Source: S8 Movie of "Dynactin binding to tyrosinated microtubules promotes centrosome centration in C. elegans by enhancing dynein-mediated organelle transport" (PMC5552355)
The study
The authors use genome-edited C. elegans and RNAi to test how microtubule binding by dynactin, an activator of the motor dynein, contributes to dynein's work in the one-cell embryo.

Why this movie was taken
It compares first divisions when the C-terminal tyrosine of α-tubulin, the microtubule plus-end protein EBP-2, or both are disrupted. Four labelled panels: control (top left); tba-1/2(YA/YA), with this tyrosine changed to alanine in TBA-1 and TBA-2, the two main early embryonic α-tubulins (top right); ebp-2(RNAi) (bottom left); both combined (bottom right). Greyscale shows GFP::histone H2B (chromosomes, pronuclei) and GFP::γ-tubulin (centrosomes), both in the same channel. Anterior is left. The methods describe maximum projections of 7 planes 1 µm apart. One frame every 10 s, 57 frames (about 9.5 min); no printed clock. Scale bar 10 µm. The text also cites this movie for a tyrosine plus p150(G45R) mutant, but no panel carries that label.

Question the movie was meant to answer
Does changing the tubulin tyrosine, depleting EBP-2, or both alter the movement, position or orientation of the pronuclei and centrosomes along the embryo, and if so how?

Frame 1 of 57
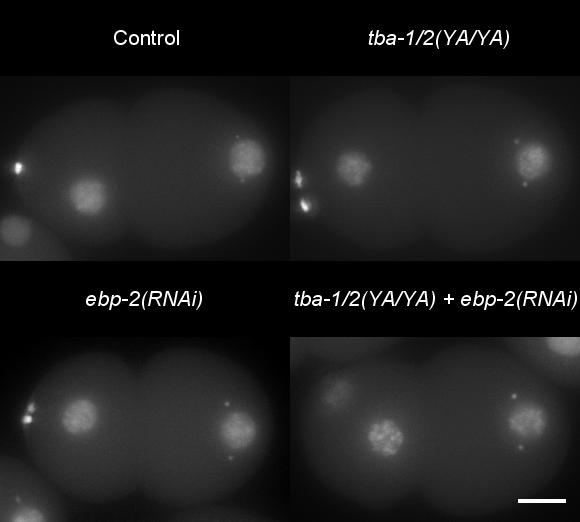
Each panel shows a one-cell embryo before its pronuclei meet: the maternal pronucleus lies anteriorly and the sperm-derived one near the posterior pole, flanked by two γ-tubulin-marked centrosomes that have already separated. The notch at mid-embryo is the pseudocleavage furrow, a transient actomyosin ingrowth. The intense histone bodies at the anterior edge in three panels are polar bodies; the fainter one in the double-perturbation embryo is probably one out of focus.

Normally, the centrosomes grow microtubule asters. Dynein on the maternal nuclear envelope walks toward their minus ends, carrying that pronucleus posteriorly, while dynein in the cytoplasm and at the cortex helps centre the joined pronuclei and rotate the centrosome pair onto the long axis before spindle assembly. Dynactin's p150 subunit has a CAP-Gly domain that, in other work, recognises the terminal tyrosine of α-tubulin and the similar tail of EB proteins. The experiment removes these contacts singly and together.

So far all four embryos have two intact pronuclei, and both centrosomes sit beside the paternal one, roughly across the long axis. The doubly perturbed embryo has clumpier chromatin and slightly closer pronuclei (about 30 µm, versus 33 in control), so it may simply be further into prophase; no defect can be inferred yet.

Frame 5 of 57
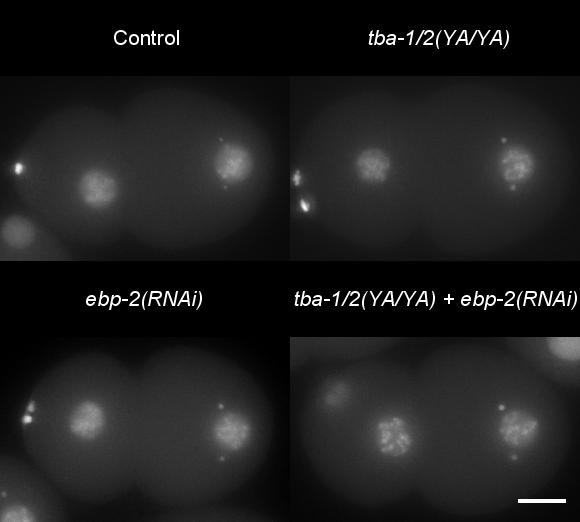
In all four embryos the pronuclei are moving toward each other, so none of the perturbations has abolished early transport. The paternal pronucleus and its centrosomes leave the posterior end together, consistent with nucleus–centrosome attachment, while the maternal pronucleus drifts posteriorly. Over 40 s the gap shrinks by about 5 µm in control, 7 in tba-1/2(YA/YA), 3 in ebp-2(RNAi) and 3.5–4 in the double perturbation.

This is still slow travel. Posteriorly directed cytoplasmic flow, which accompanies pseudocleavage in other work, may carry the maternal pronucleus as much as dynein does, whereas the paternal complex is probably being moved by its growing asters. The smaller approach in the two EBP-2-depleted embryos could therefore reflect stage or embryo-to-embryo variation.

Prophase condensation advances too: paternal chromatin turns clumpy in tba-1/2(YA/YA), and the doubly perturbed embryo resolves short, thread-like chromosomes, supporting its being further into prophase. Each centrosome pair still lies across the long axis.

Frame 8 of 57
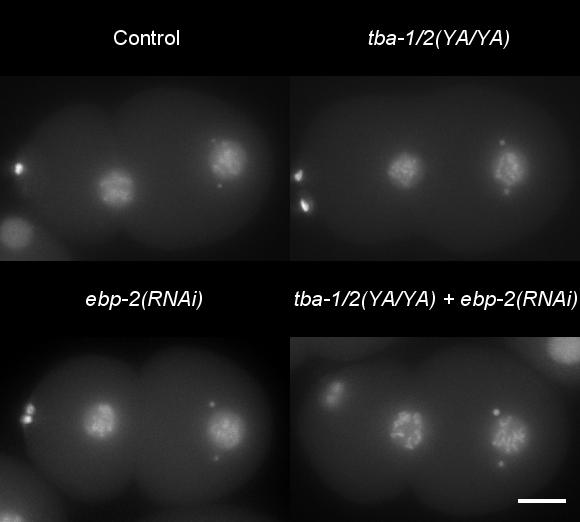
The two pronuclei keep converging in all four embryos, and the difference suggested earlier for the EBP-2-depleted embryos has faded. Over 30 s the gap closes by roughly 4–5 µm in control, ebp-2(RNAi) and the double perturbation, but by about 8 µm in tba-1/2(YA/YA). Most of that last change comes from the maternal pronucleus, which runs about 5 µm in the first 20 s and then slows. That speed probably means microtubules have reached it and envelope dynein is pulling it toward the asters, so losing the tubulin tyrosine does not prevent this. It is one embryo, possibly slightly further along, so it does not show that the mutation speeds transport.

The paternal pronucleus advances only 1–2 µm in each embryo. Its centrosomes remain attached, roughly across the long axis, mostly toward its anterior face, where their asters can reach the maternal pronucleus. Chromatin also becomes more textured in control, while the doubly perturbed embryo still has the most distinct chromosomes, consistent with a later prophase stage.

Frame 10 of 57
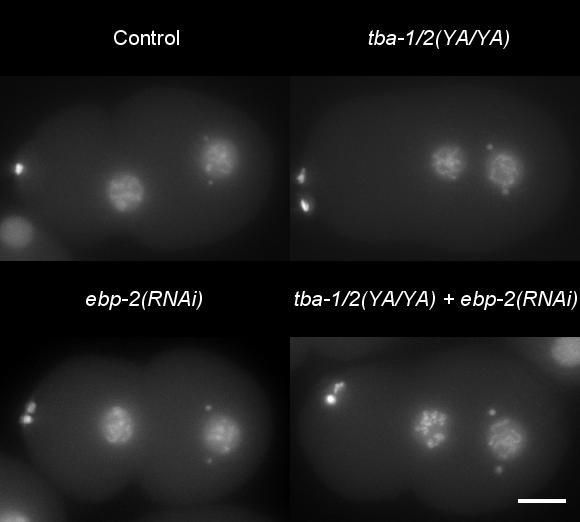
The maternal pronucleus in tba-1/2(YA/YA) has entered its fast run toward the asters, covering about 2.5 µm in the first 10 s and 6.5 µm in the next. The gap halves, from about 22 to 12 µm. Such abrupt acceleration fits envelope dynein engaging astral microtubules better than cytoplasmic flow does, and is stronger evidence of capture than the earlier short run. Dynein, which is not labelled here, can therefore probably drive rapid transport without the tubulin tyrosine.

The double-perturbation embryo is also accelerating, its maternal pronucleus moving about 5 µm, versus roughly 3.5 in ebp-2(RNAi) and 2 in control. The pseudocleavage furrow has smoothed only in tba-1/2(YA/YA), which fits its being further along. It still clearly notches the other three, the double included, so furrow stage does not account for the double's lead.

Paternal pronuclei advance only 1–2 µm. In tba-1/2(YA/YA) one centrosome shifts toward the approaching pronucleus, tilting the pair slightly; the other pairs stay nearly transverse.

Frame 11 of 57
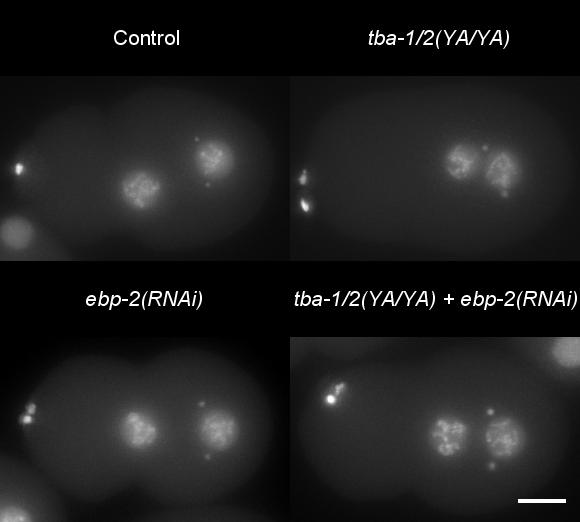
All four maternal pronuclei are now in fast transport, so neither perturbation, alone or combined, prevents this run, which microtubule capture by envelope dynein probably drives. The ebp-2(RNAi) pronucleus makes the largest step, about 4.5–5 µm in 10 s, against roughly 4 in the double perturbation and 3 in control. This reversal of the previous ranking supports embryo stage, rather than genotype, as its main cause.

The tba-1/2(YA/YA) pronucleus has slowed from about 6.5 to 3 µm per 10 s as it comes within a few micrometres of its partner. It is probably running out of track near the centrosomes, or being crowded by the asters and the paternal pronucleus.

Paternal pronuclei move anteriorly by only about 1 µm or less. In control and ebp-2(RNAi), one centrosome shifts anteriorly more than the other, tilting the pair slightly. The tba-1/2(YA/YA) pair stays modestly tilted, and the double-perturbation pair remains almost transverse. It is still too early to read these angles as rotation or its failure, because no pair of pronuclei has clearly met.

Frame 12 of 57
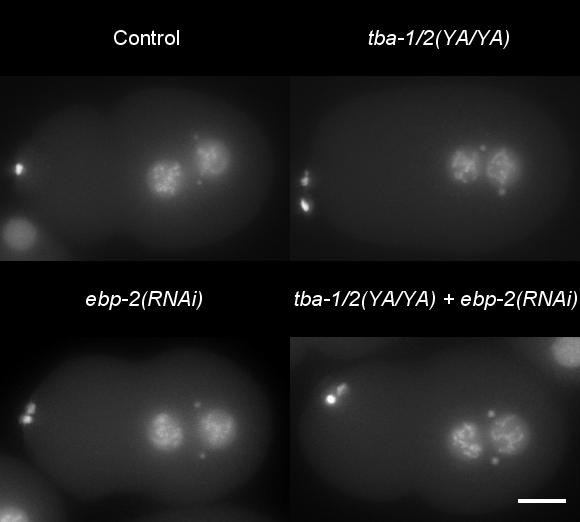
The control and ebp-2(RNAi) maternal pronuclei now make their fastest runs so far, each about 5.5 µm in 10 s, cutting the centre-to-centre gap from about 16–17 to 10–11 µm. Envelope dynein is probably drawing both along astral microtubules, and the matched speed argues against EBP-2 being required for this run. The ebp-2(RNAi) pseudocleavage furrow is also relaxing, as those of the two tyrosine-mutant embryos did around their accelerations; the control's stays about 2.5 µm deep, so a fast run does not require furrow relaxation.

The tba-1/2(YA/YA) pronuclei are almost touching and close by only about 1 µm. In the double perturbation, the maternal pronucleus still advances nearly 4 µm, but the paternal one shifts about 1 µm posteriorly while its centrosomes barely follow and draw closer together. The arriving pronucleus may be pushing it, or the centrosomes may be being pulled into the cleft between the two.

One control centrosome moves anteriorly, undoing most of that pair's earlier tilt, so that tilt was not early rotation. Only tba-1/2(YA/YA) keeps a clear tilt, of about 20–25°.

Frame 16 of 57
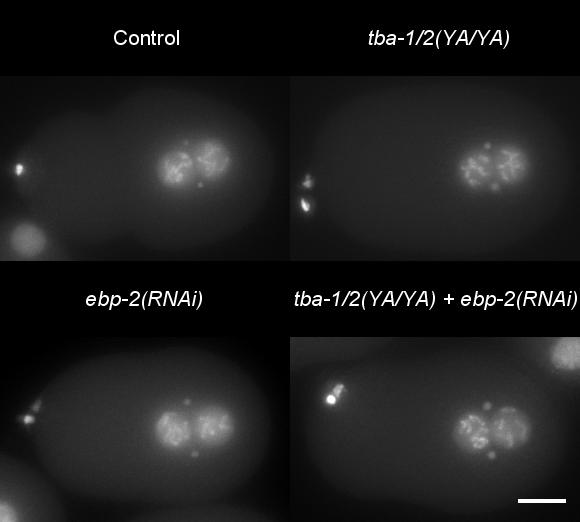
The pronuclei have met in all four embryos, so neither changing the tubulin tyrosine, depleting EBP-2 nor doing both prevents their union. Centre-to-centre gaps level off at about 6.5–8 µm, near one pronuclear diameter. The control maternal pronucleus takes one last step of about 2–2.5 µm, then almost stops, as expected once it abuts its partner.

The centrosomes now flank the cleft between the pronuclei in every embryo, probably held by dynein on both envelopes. In control and ebp-2(RNAi) they reach it partly by shifting anteriorly about 1–2 µm. In tba-1/2(YA/YA) the lagging centrosome catches up, more than halving the tilt to about 10°, so that earlier tilt was not lasting rotation. Control's tilt, now near 18°, fluctuates too, while the other two pairs stay nearly transverse.

Each complex sits about two-thirds of the way toward the posterior pole, with no clear centration yet. The pseudocleavage furrow persists only in control, while chromatin resolves into threads most clearly in tba-1/2(YA/YA) and the double perturbation, so the embryos remain imperfectly stage-matched.

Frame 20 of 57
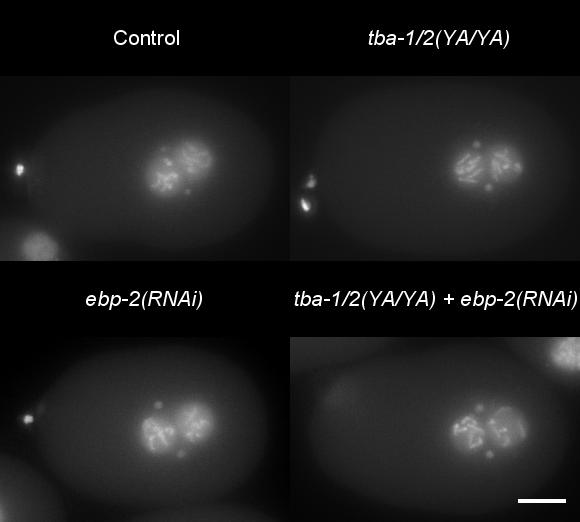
Centration has begun, and here the embryos first separate by tubulin genotype. Over 40 s the joined pronuclei and their centrosomes move anteriorly about 3.5–4 µm in control and 4.5 µm in ebp-2(RNAi), but only about 2 µm in tba-1/2(YA/YA) and 1 µm in the double perturbation.

The centrosome pair also starts turning toward the long axis, one member leading anteriorly: its tilt rises from about 18 to 30° in control and 8 to 25° in ebp-2(RNAi), whereas the two tyrosine-mutant embryos gain only 5–7°, close to earlier fluctuations.

Stage does not easily explain this lag, because the mutant pronuclei met no later and carry the more distinct, rod- or thread-like chromosomes, while control's furrow is only now relaxing. Probably dynactin's contact with tyrosinated microtubules helps dynein start pulling the asters forward, a step more demanding than pronuclear transport, with EBP-2 dispensable. With one embryo each, this remains provisional, and delay cannot yet be distinguished from failure.

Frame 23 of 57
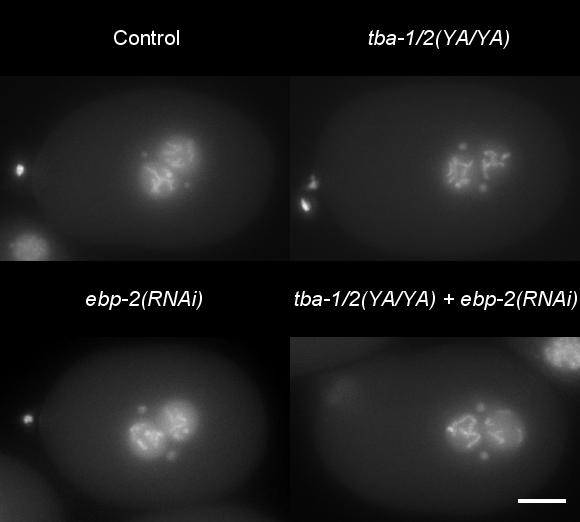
The joined pronuclei keep centring in three embryos, but the double-perturbation complex is nearly stalled. Over 30 s the complex moves anteriorly about 2 µm in control, 2.5 µm in ebp-2(RNAi) and 2 µm in tba-1/2(YA/YA), against roughly 0.5 µm in the double. Losing the tyrosine alone therefore looks, so far, more like delayed centration than failure; the complex still lags, near 62% of embryo length versus about 55% in control.

Rotation separates the embryos differently. Control's centrosome pair swings from about 30 to 55°, with the pronuclei turning alongside as one unit. Tilt reaches only about 32° in ebp-2(RNAi) and 26° in tba-1/2(YA/YA), and falls to about 4° in the double, where net torque is apparently absent. EBP-2 probably supports the residual pulling once the tyrosine is lost.

Time may be short: diffuse histone signal is fading around the tba-1/2(YA/YA) chromosomes, suggesting that its nuclear envelopes are becoming permeable before alignment.

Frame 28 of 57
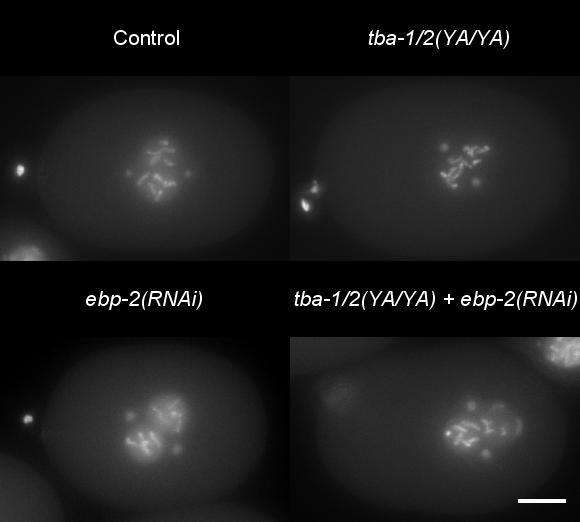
The control complex finishes centring and rotation just as its nuclear envelopes become permeable. Its centrosome pair swings steadily from about 55 to 77° before diffuse histone signal starts to fall, and reaches 90°, on the long axis near mid-embryo, while more than half of that signal is lost. This is close to the usual C. elegans order, in which the complex centres and rotates before envelope breakdown (PMC13712525). In ebp-2(RNAi) the complex is also centred but has turned only from about 32 to 55° when its pronuclei, too, start to lose diffuse histone, about a third of it by now, so little time remains to align before breakdown.

The tyrosine mutant has the order reversed: with its envelopes already failing, tba-1/2(YA/YA) moves anteriorly another 2.5–3 µm, to about 57% of embryo length, and turns to about 42°, while its two chromosome sets gather between the centrosomes. Its spindle is probably assembling obliquely and off-centre. The double-perturbation complex advances under 1 µm, staying near 65%, as its envelopes begin to leak. Its tilt climbs gradually to about 17°, barely beyond the 15° it reached by fluctuation before meeting, so any torque is weak. Both contacts therefore probably contribute to dynein's pull, the tyrosine more.

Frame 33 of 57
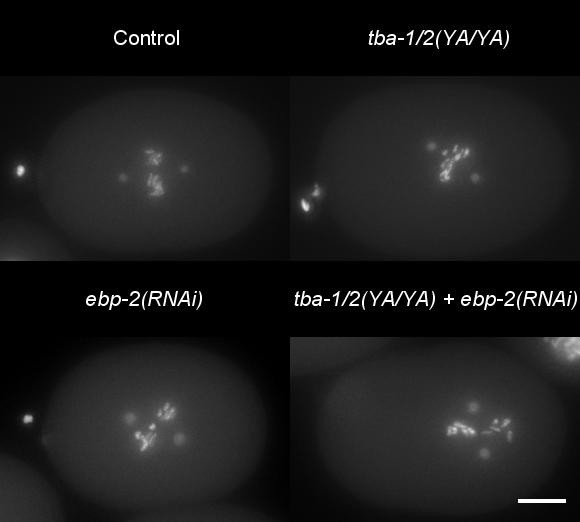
All four embryos have passed nuclear envelope breakdown and are gathering chromosomes between the centrosomes, so any remaining misorientation passes to the spindle. In control, two compact chromosome groups sit across the embryo near its middle, with the centrosomes still within about 8° of the long axis.

The ebp-2(RNAi) pronuclei lose the rest of their diffuse histone within about 20 s, at a tilt near 60°, so this spindle starts to assemble oblique though centred. Turning continues afterwards, reaching roughly 67° without net displacement. The tba-1/2(YA/YA) pair also turns, from about 42 to 55°, and advances another 1–1.5 µm to about 54% of embryo length. Dynein can therefore probably still pull its asters after the nuclei dissolve, making this a delay that is being partly repaired.

The double-perturbation complex stays near 65%, its tilt slipping to about 13°, so the earlier gain was not sustained. Its chromosomes lie strung along the long axis between transversely placed centrosomes, as expected for a spindle forming crosswise and off-centre.

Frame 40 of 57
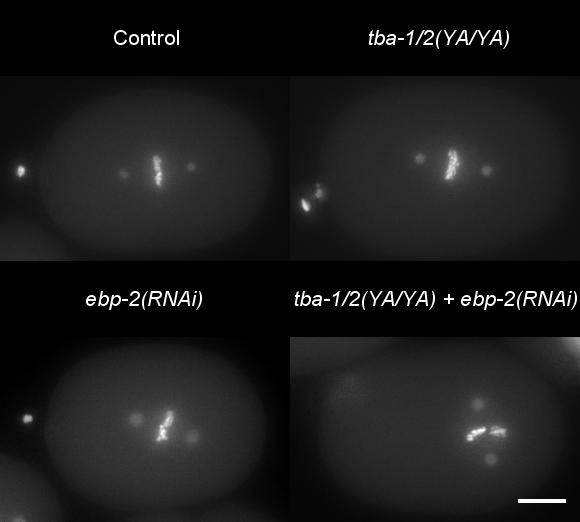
Three embryos reach metaphase with a single tight chromosome plate, while the double-perturbation embryo builds its spindle across the embryo. The tba-1/2(YA/YA) embryo makes the largest correction: its centrosome pair turns steadily from about 55 to 80° while the plate forms, bringing it within about 10° of the long axis near 54% of embryo length. Here rotation is delayed rather than lost. Probably dynein, without tubulin's tyrosine, still pulls the spindle's asters enough to turn it, perhaps helped by spindle elongation from about 11 to 14 µm in an oblong cell.

The ebp-2(RNAi) pair gains only a few degrees, to about 73°, and drifts 1.5–2 µm posteriorly; control shifts about 1 µm that way. This may be early posterior displacement, driven in other work by stronger posterior cortical pulling.

The double-perturbation pair elongates by about 2 µm but stays at 13° and near 66%. So its spindle assembles but barely turns. Its chromosomes gather between the centrosomes into two groups, with a gap still between them along the long axis, so congression is incomplete.

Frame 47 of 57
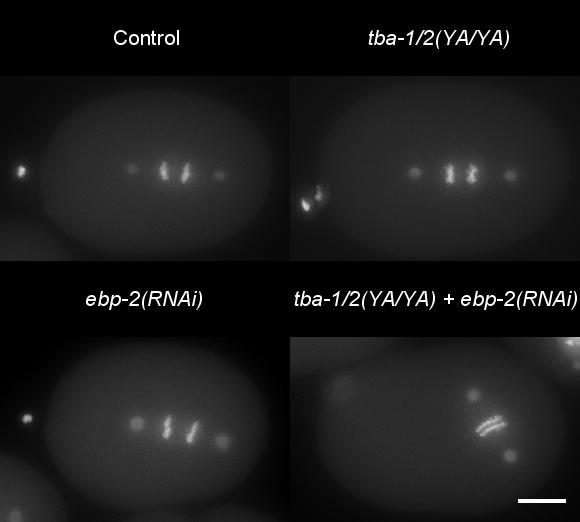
All four embryos enter anaphase, and as cortical pulling rises even the doubly perturbed spindle begins to turn. Its chromosomes first close the remaining gap into one plate, so congression was late rather than failed, and sister chromatids separate only now, 10–20 s after the others. Its tilt stays near 13–15° until shortly before anaphase, then climbs to about 31° within 20 s. Cortical dynein can therefore probably still apply torque without either contact, though too late to align the spindle before segregation.

The other three spindles separate their chromatids along the long axis, by about 4.5–5 µm. The ebp-2(RNAi) spindle completes its alignment around anaphase onset, then tilts again by about 12°. Control and tba-1/2(YA/YA) spindles rock from side to side, as expected of competing cortical pulls, control briefly swinging nearly 30° off the axis. All three are displaced posteriorly by a similar 4–5 µm at or just before anaphase onset. They then slip back unequally, to a net 4 µm in control, 3 in ebp-2(RNAi) and 2 in tba-1/2(YA/YA), near 57–61% of embryo length. Losing either contact alone thus largely spares this pulling.

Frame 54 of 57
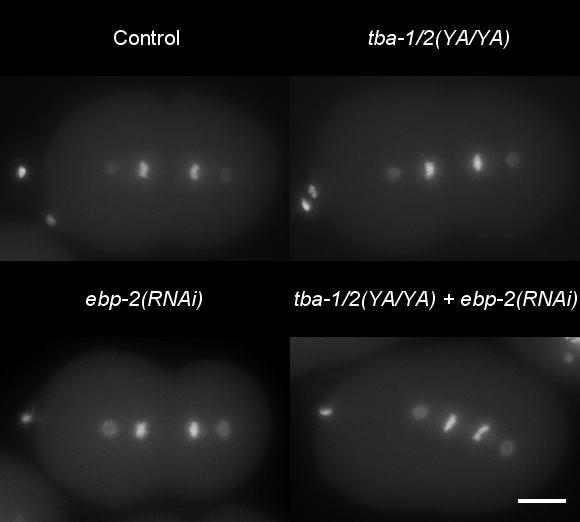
The doubly perturbed spindle is rescued during anaphase: it swings onto, and recentres along, the long axis while already segregating chromosomes. Its tilt rises from about 31 to 43° in 20 s, jumps to about 73° in the next 20 s, then wobbles between 62 and 73°. Both ends take part in the swing: over those 40 s one centrosome travels about 7 µm anteriorly while the posterior one sweeps about 6 µm sideways, close under the posterior cortex. The posterior one then swings most of the way back, and the other goes on to about 11 µm in all, bringing the spindle midpoint from roughly 70 to 59% of embryo length. Sideways sweeps this large, similar to control's 7–8 µm, suggest that anaphase cortical dynein can act strongly without either contact, helped by spindle elongation in an oblong cell.

All four spindles elongate by about 5 µm. The other three embryos' chromatid sets reach about 10–11 µm apart, versus 6–7 in the double. Their spindles rock and settle near the axis, control's most widely. Cytokinesis begins: the furrow cuts deepest in ebp-2(RNAi), is shallow in control and tba-1/2(YA/YA), and is not yet evident in the double, consistent with its later anaphase onset.

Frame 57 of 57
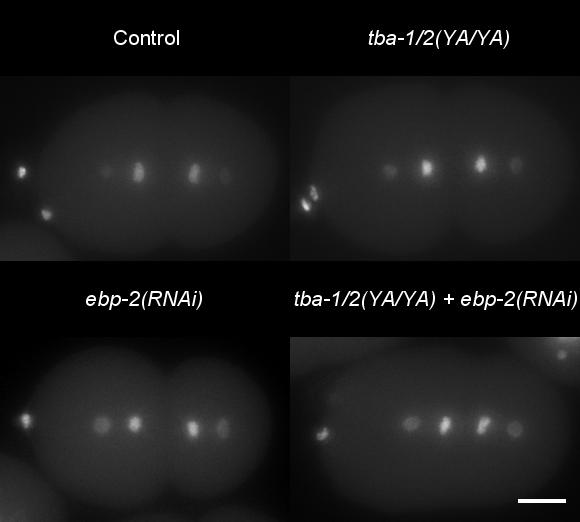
The doubly perturbed spindle completes its rescue. Its axis goes from about 68 to 81° in 10 s, then eases to about 87°, level with the other three, while its midpoint holds near 59% of embryo length. Cortical dynein probably still turns it, helped by the oblong cell as the spindle lengthens from about 20 to 21.5 µm. Its chromatid sets separate from about 6.5 to 7.5 µm, versus 11–12 µm elsewhere.

The ebp-2(RNAi) furrow deepens slightly behind mid-embryo, marking out a larger anterior cell, and its posterior centrosome stays flattened across the axis, as microtubule pulling is known to cause (PMC13643532). In tba-1/2(YA/YA) the furrow advances mainly from one side, from about 2.4 to 3.7 µm deep. Control's stays shallow, near 1 µm, and none is clear in the double.

Across these single embryos, pronuclear meeting and anaphase pulling survive every perturbation. Centration and rotation before spindle assembly are delayed without the tyrosine, mildly affected in rotation without EBP-2, and nearly stalled without both, suggesting partly redundant contacts. The movie ends before the double embryo's division outcome is visible.

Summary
Dynein is thought to walk along microtubules from the sperm-derived centrosomes, uniting the pronuclei, then centring and rotating the complex so the spindle forms along the long axis. Dynactin, in other work, can contact microtubules through α-tubulin's terminal tyrosine and EB proteins. All four maternal pronuclei made fast posterior runs around 70–110 s and met their partners by 150 s. The control complex centred and aligned by about 270 s, just as its nuclear envelopes became permeable. The tba-1/2(YA/YA) complex lagged: its envelopes failed at only about 25–30° of rotation (220–240 s), it reached about 42° by 270 s, and its spindle corrected to about 80° by 390 s. The ebp-2(RNAi) complex centred normally but lost its envelopes at about 55–60°, aligning around anaphase onset. The double-perturbation complex stayed near 65% of embryo length, and its spindle assembled crosswise (13° at 390 s). All entered anaphase by about 460 s; the double's spindle then swung onto the long axis, reaching about 87° at 560 s.

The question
Yes, though the movie answers partly: the double defect is clear, but there is one imperfectly stage-matched embryo per condition. Pronuclear migration and meeting survive every perturbation (frames 10–16). Losing the tyrosine delays centration and rotation (frames 20–33), with spindle alignment largely recovered by frame 40. EBP-2 depletion spares centration and mildly slows rotation (frames 23–33). Combining them nearly stalls both, leaving a posterior, transverse spindle (frames 28–40) that aligns only around and during anaphase (frames 46–57). Each single perturbation leaves the posterior displacement around anaphase onset close to control, 4–5 µm at its peak (frames 40–45). This suggests partly redundant contributions, the tyrosine's being larger. The movie cannot show that dynactin binding is the cause, because dynein, dynactin and microtubules are not labelled and either perturbation could also alter microtubules.

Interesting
1. The double-perturbation spindle turns from about 15° just before anaphase to 87° at the end, its posterior centrosome sweeping sideways about as far as control's. Cortical dynein may need neither contact, or cell shape may guide the elongating spindle. The rescue is clear; its cause is uncertain. Depleting GPR-1/2, which removes cortical pulling, would separate these.

2. The ebp-2(RNAi) complex centres at least as fast as control but rotates more slowly, so the forces for centring and turning may differ in their need for EBP-2. Confidence is low, because control's complex already had more tilt at meeting. Tracking many embryos aligned to envelope breakdown, with astral microtubules labelled, would test it.

3. The double-perturbation embryo began with the most condensed chromosomes, yet lost its envelopes no earlier than control, congressed late and entered anaphase 10–20 s after the others. Its two chromosome groups lay apart along the long axis, perhaps because unrotated pronuclei deliver chromosomes far from the spindle axis, or because kinetochore attachment is slow. A checkpoint delay gets little support here: envelope breakdown to anaphase takes about 165–185 s in control, ebp-2(RNAi) and the double, and longest, about 210 s, in tba-1/2(YA/YA). Repeating this timing in many embryos with and without MDF-1 (Mad1) would test it.

